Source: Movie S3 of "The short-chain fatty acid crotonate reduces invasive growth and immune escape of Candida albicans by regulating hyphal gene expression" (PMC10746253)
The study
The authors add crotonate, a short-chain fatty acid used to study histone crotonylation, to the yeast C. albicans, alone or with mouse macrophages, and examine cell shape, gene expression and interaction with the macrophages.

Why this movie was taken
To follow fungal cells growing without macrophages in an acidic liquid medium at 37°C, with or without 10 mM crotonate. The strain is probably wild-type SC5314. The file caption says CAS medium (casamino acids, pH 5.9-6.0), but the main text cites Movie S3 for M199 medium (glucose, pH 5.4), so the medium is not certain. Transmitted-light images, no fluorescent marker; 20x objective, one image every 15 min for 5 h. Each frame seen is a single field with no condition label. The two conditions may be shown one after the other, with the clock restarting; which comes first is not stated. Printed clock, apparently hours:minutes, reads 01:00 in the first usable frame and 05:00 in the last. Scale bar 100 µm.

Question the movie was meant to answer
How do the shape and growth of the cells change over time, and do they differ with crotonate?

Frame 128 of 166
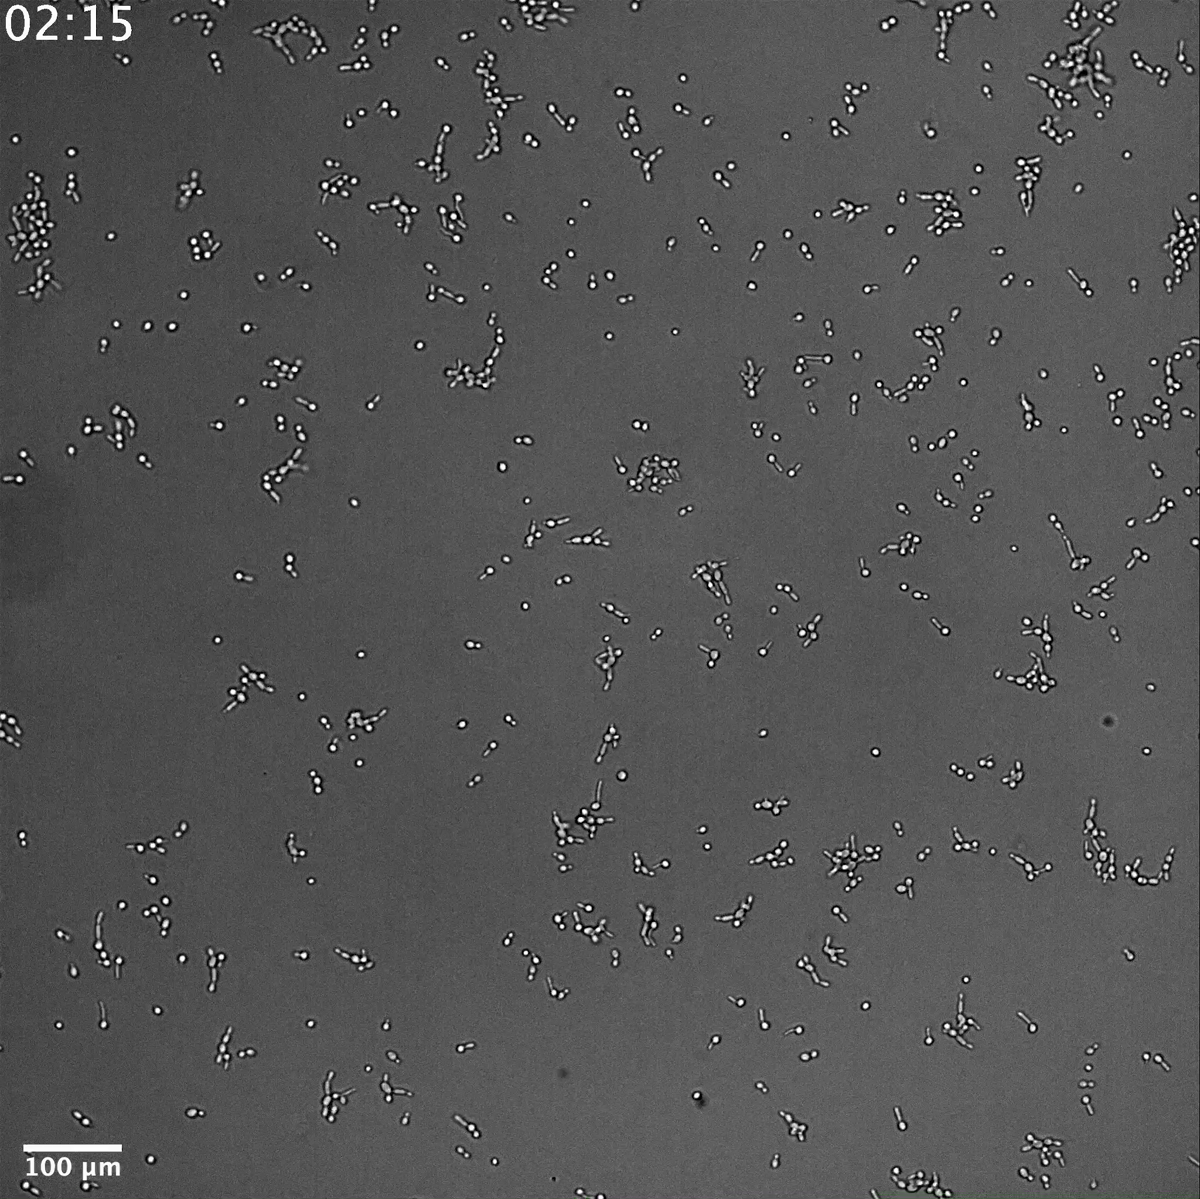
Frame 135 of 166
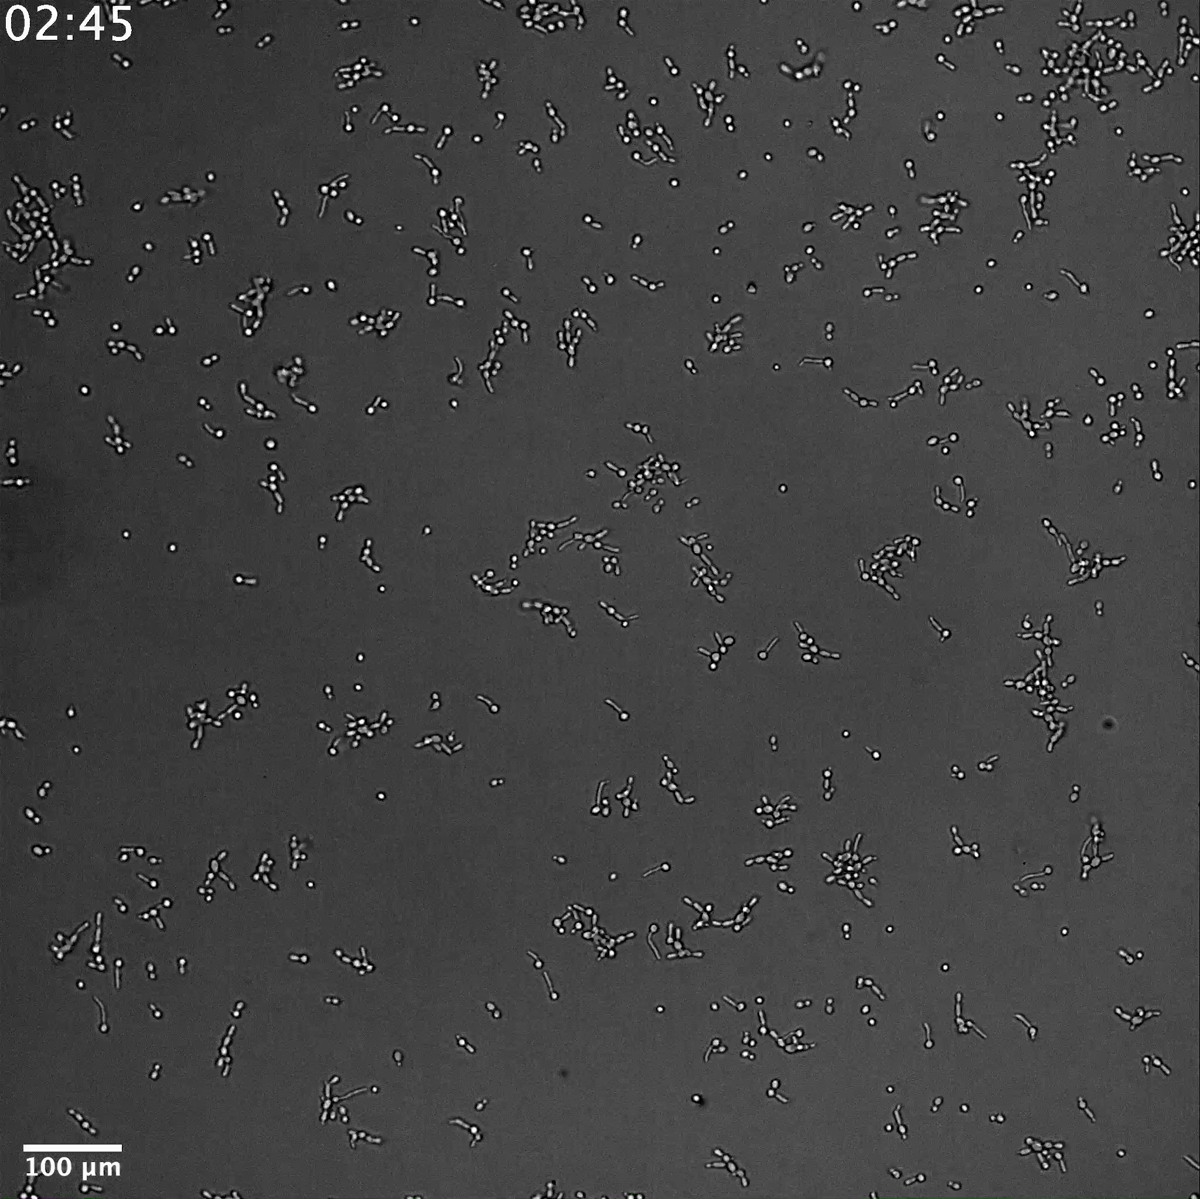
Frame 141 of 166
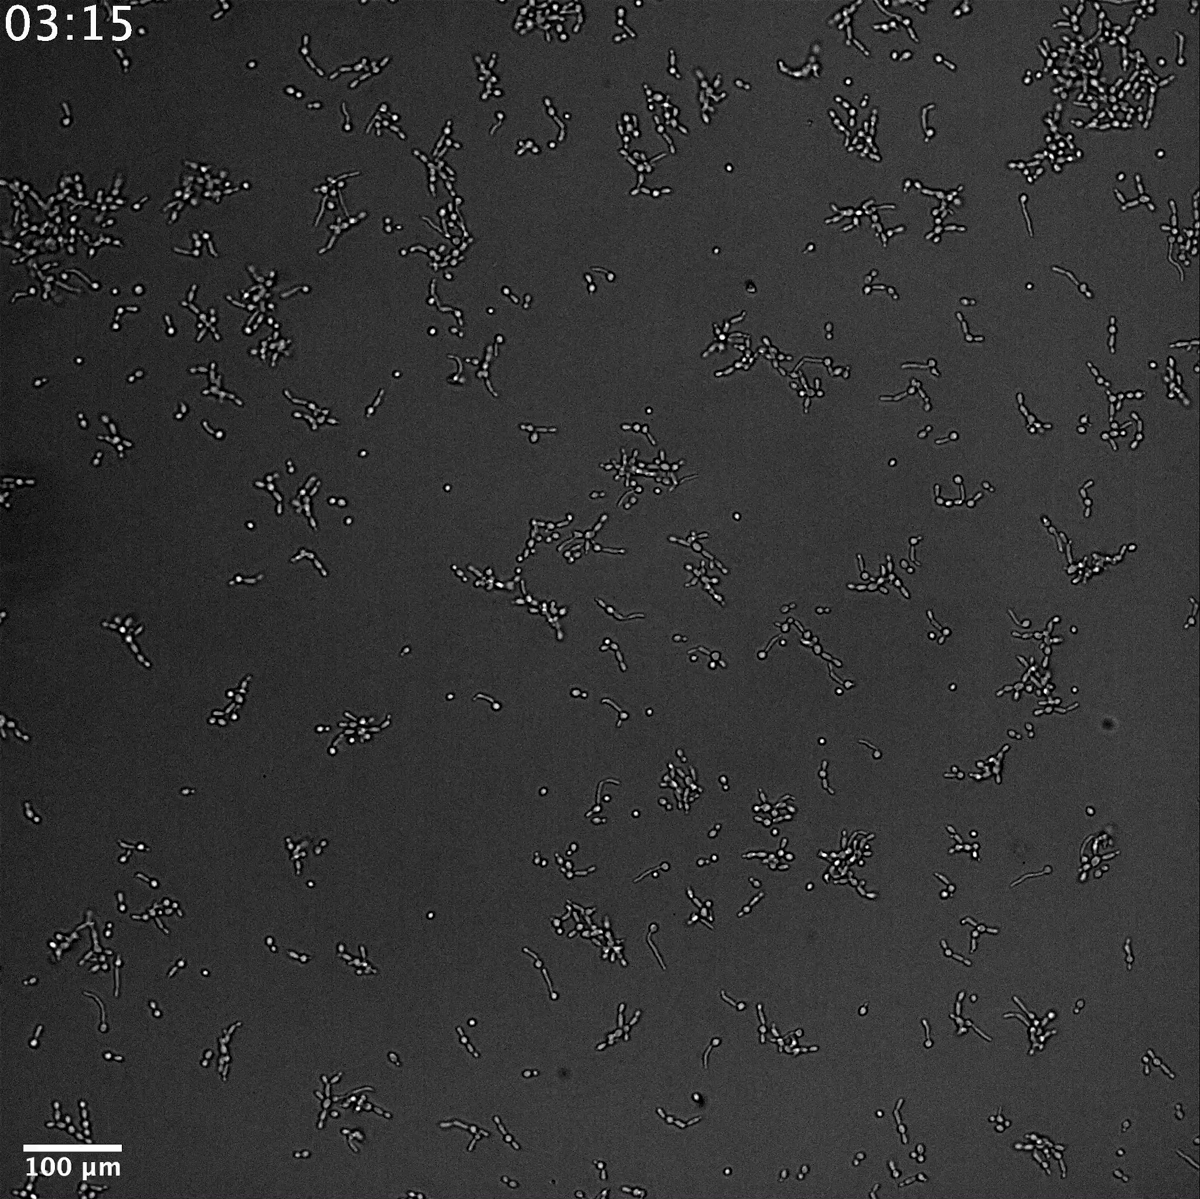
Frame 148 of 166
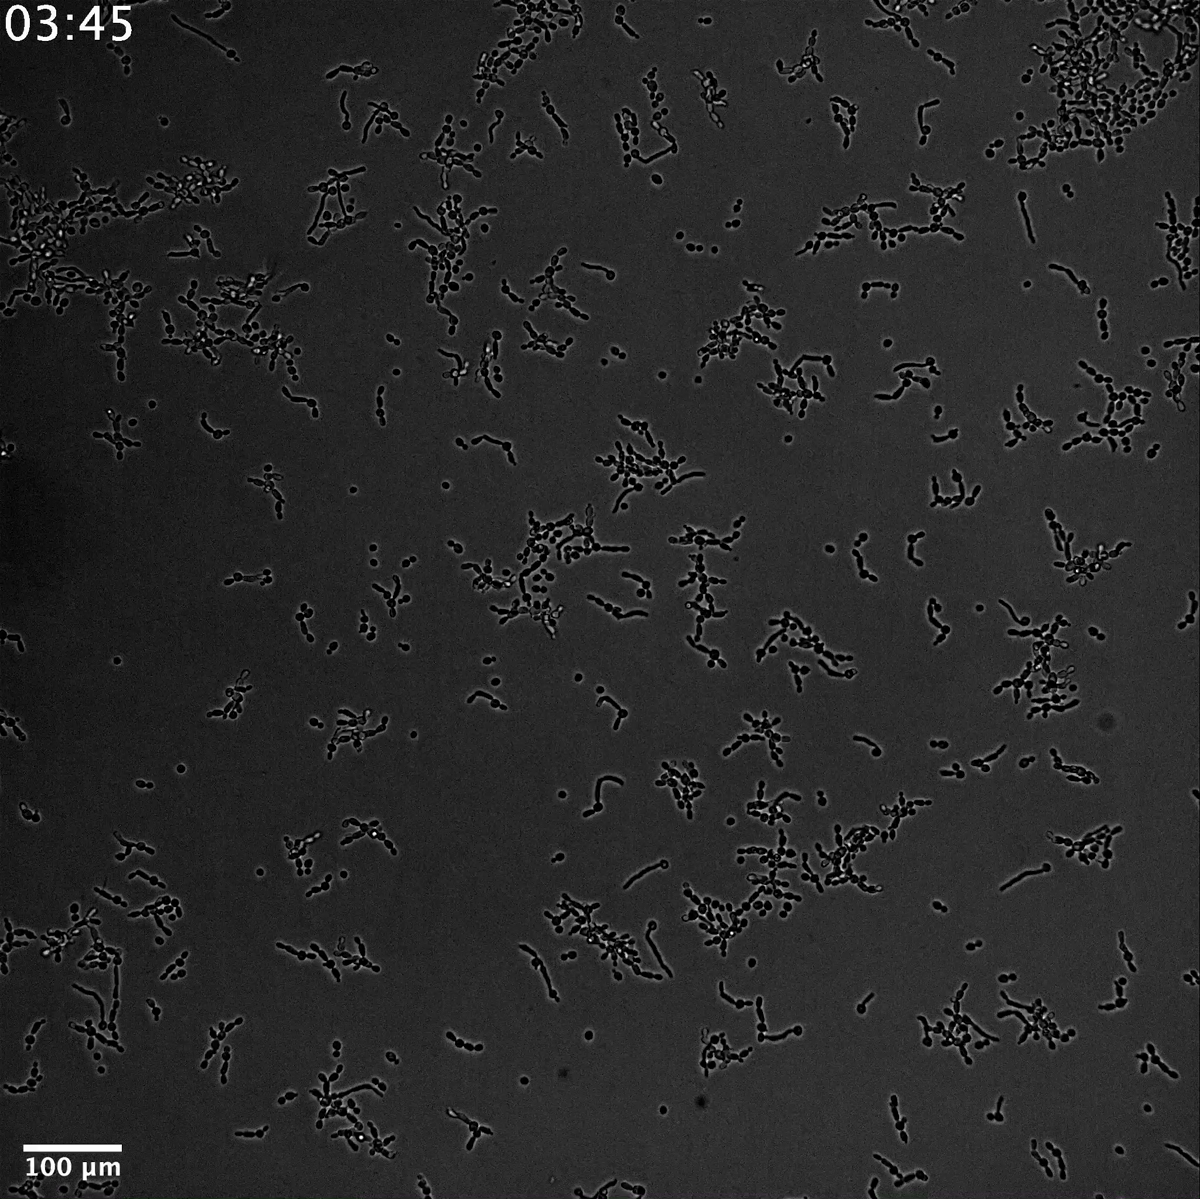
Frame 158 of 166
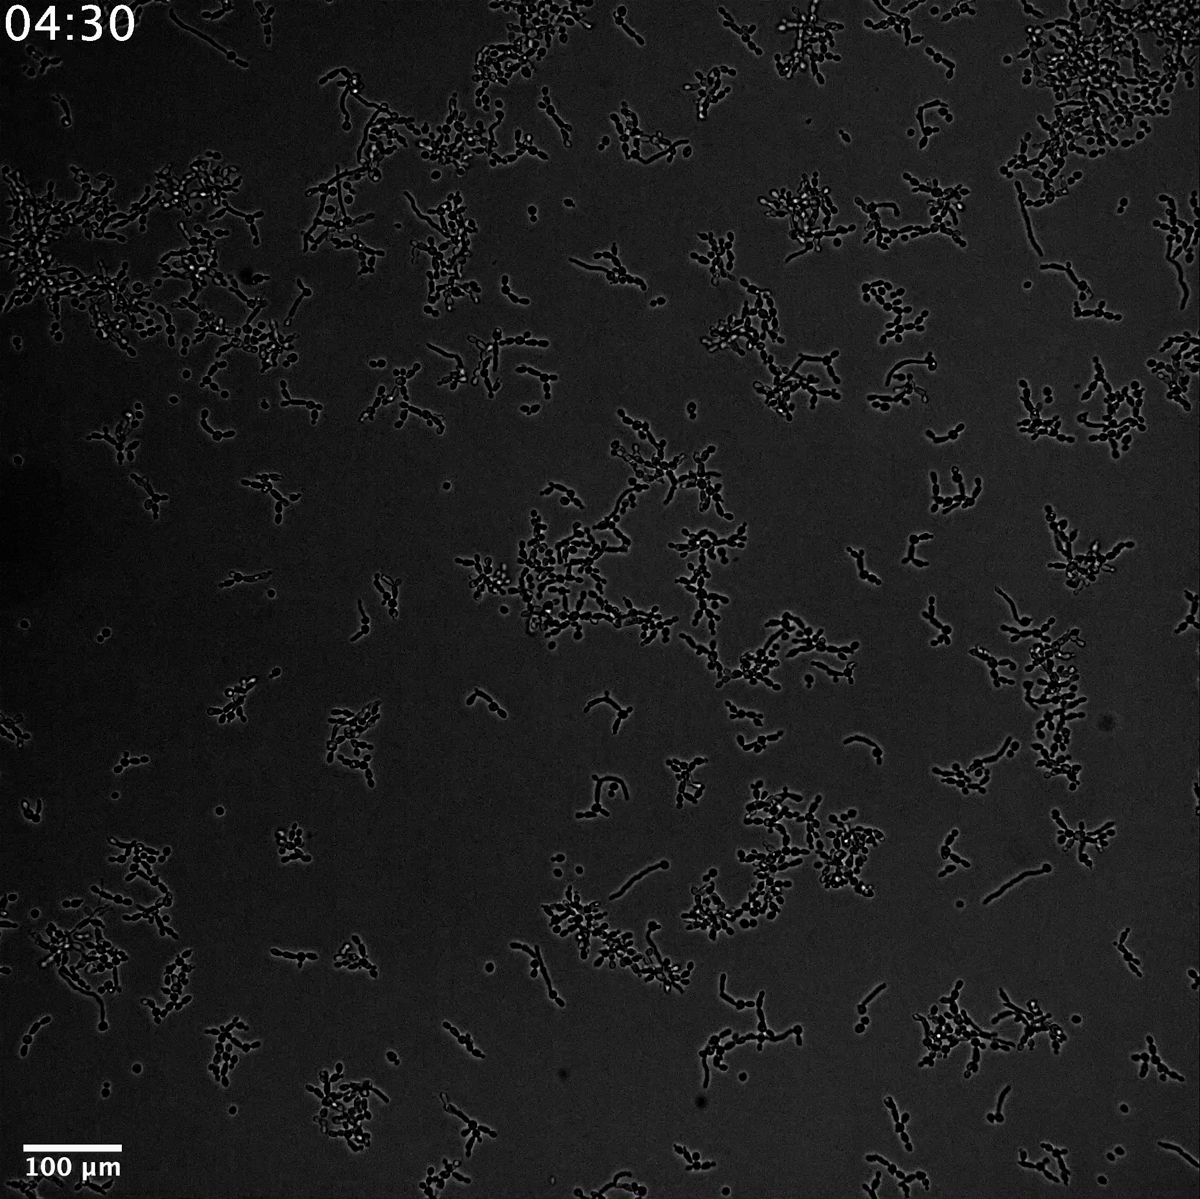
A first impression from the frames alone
Cells that started a smooth germ tube later continue it as pinched ovals. Seen: settled tubes that look smooth and narrow at about 02:45-03:15 later extend as ovals set off by necks. Of 19 settled tubes followed in the earlier notes, 9 became pinched and 10 stayed smooth. Control tubes on single mothers stay narrow for hours, including after their own focus change. Known: starting and maintaining hyphae are genetically separable, since ume6 and eed1 mutants start tubes but do not sustain them. Inference: crotonate may weaken the maintenance step as well as initiation, so single-time hyphal counts would miss part of the effect. Caveat: contrast reverses at 03:30, when many necks become easier to see. Ovals beyond the earlier tip position argue for new growth, but necks within the older part of a tube could have been hidden before.

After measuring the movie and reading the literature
Crotonate-treated fungal tubes stop, then bud
In crotonate-treated Candida, 14 of 18 followed thin outgrowths stopped at about 20 micrometres and restarted as a new cell at the tip (an oval one in 10), while 11 of 12 measured untreated outgrowths kept growing and one slow, short one did not settle the matter.

No septum, nucleus or hyphal marker is imaged, so the cause cannot be settled from this movie. What can be settled is the order of growth.

Untreated Candida albicans in casamino acid medium sends out a narrow tube that keeps growing. Of 12 measured untreated tubes, 11 passed 40 micrometres without a stop, at about 7 micrometres per 15 minutes; one slow tube was flat at about 20 micrometres in its last step.

With crotonate, 14 of 18 settled tubes stopped and then restarted at the tip. Ten restarts were oval or short, four were straight after a kink, and four tubes showed no break. In seven traced tubes the first segment changed by only 0.2 micrometres between 3:15 and 4:00, so the new cell is growth at or beyond the old tip. Eleven of 16 timed events precede the contrast reversal at 3:30, and untreated tubes stay smooth after their own reversal. Focus is not the main cause.

The first reader proposed a hyphal start followed by failed maintenance. Three results go against taking that as shown. In 16 of 16 timed cells the mother budded again within one frame of the tip. Crotonate mothers rebudded 60-75 minutes after their first outgrowth in eight of eight, against at least 135 minutes in five of seven isolated untreated mothers; one untreated mother took about 90. Paired budding is, from established knowledge, how pseudohyphae divide, and long narrow pseudohyphae can resemble hyphae. One result goes the other way: early tubes are as narrow as control hyphae (2.7 and 2.5 micrometres, p = 0.44) and narrower than pinched buds (3.5). Later they measure wider, with focus and age unmatched. I favour a pseudohyphal cycle with a long first cell, at about 60%.

The limits are real: selected cells, unblinded readings, 15-minute steps, one field per condition. In the M199 movie only one cell could be followed; it agreed.

The paper reports that crotonate gives pseudohyphae and raises Nrg1. The passages, Figs 4-6 and supplements checked do not give this sequence or a count. Fig 5D shows short pinched cells in untreated wild type in M199 as well. The nearest published behaviour is the eed1 mutant, with wild type in serum-free medium close behind. What remains is a modest, counted instance under crotonate. Septin, nuclear and hyphal-gene reporters at constant focus would decide between the readings.

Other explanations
1. True germ tube, then failed hyphal maintenance (first reader's view), about 30%. For: hyphal-like early width; UME6 down and NRG1 up in macrophage RNA-seq; Nrg1 protein and its ALS3 occupancy raised by crotonate in M199 (Fig 5A,C); mutant precedent. Against: paired rebudding and short mother interval. Not tested: any hyphal marker or forced UME6 in these cells.

2. Contrast reversal reveals old necks, under 5% for tip cells. Against: first segment constant with new growth beyond it in 7 of 7 traced, 11 of 16 events before 3:30, controls smooth after their own reversal. It may explain some necks inside older segments.

3. A drifting yeast cell sticks to the tip, under 5%. Against: the cell grows from a small bump (#2, 38, 48, 59). #66 is the least certain.

4. Slower or later growth alone, under 5%. Against: 11 of 12 untreated tubes pass 20 um at about 5-11 um per 15 min.

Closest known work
PMC10746253 (opened, source): same movie; reports pseudohyphae, not the sequence.

PMC3075580 (opened), nearest by behaviour: eed1 mutant germ tubes stop extending and bud yeast cells by 3 h in time-lapse. Differs: a mutant, RPMI on plastic, no crotonate.

PMC3139633 (opened): wild type in YPD at 37 C without serum makes germ tubes, then returns to yeast growth at about 3 h as Nrg1 returns. Differs: no crotonate, no mother-tip timing in the passages read.

PMC6336421 (opened): Ume6 stability sustains hyphae; mechanism only.

PMC7161696 (opened): pseudohyphae can resemble hyphae, minimum width 2.8 um against about 2 um.

PMC9239257 (abstract only): vesicles stop filamentation and promote pseudohyphae in time-lapse.

Left as new: the counted stop-and-restart with paired rebudding under crotonate in CAS.

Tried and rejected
Automatic tip tracing failed in bright phase (dark halo between mother and tube) and clipped long tubes; hand readings replaced it. Bright-phase width gave no difference from control (p = 0.44), against the pseudohyphal reading. Dark-phase width gave a difference but focus and age differ. The M199 persistence search gave 1 usable cell from 65 candidates. The first reader's 9:10 split was not reproduced: 10 oval, 4 kinked but straight, 4 unbroken. Shuffled timing compares selected cells whose two events were both readable, so p = 0.002 is weak support.

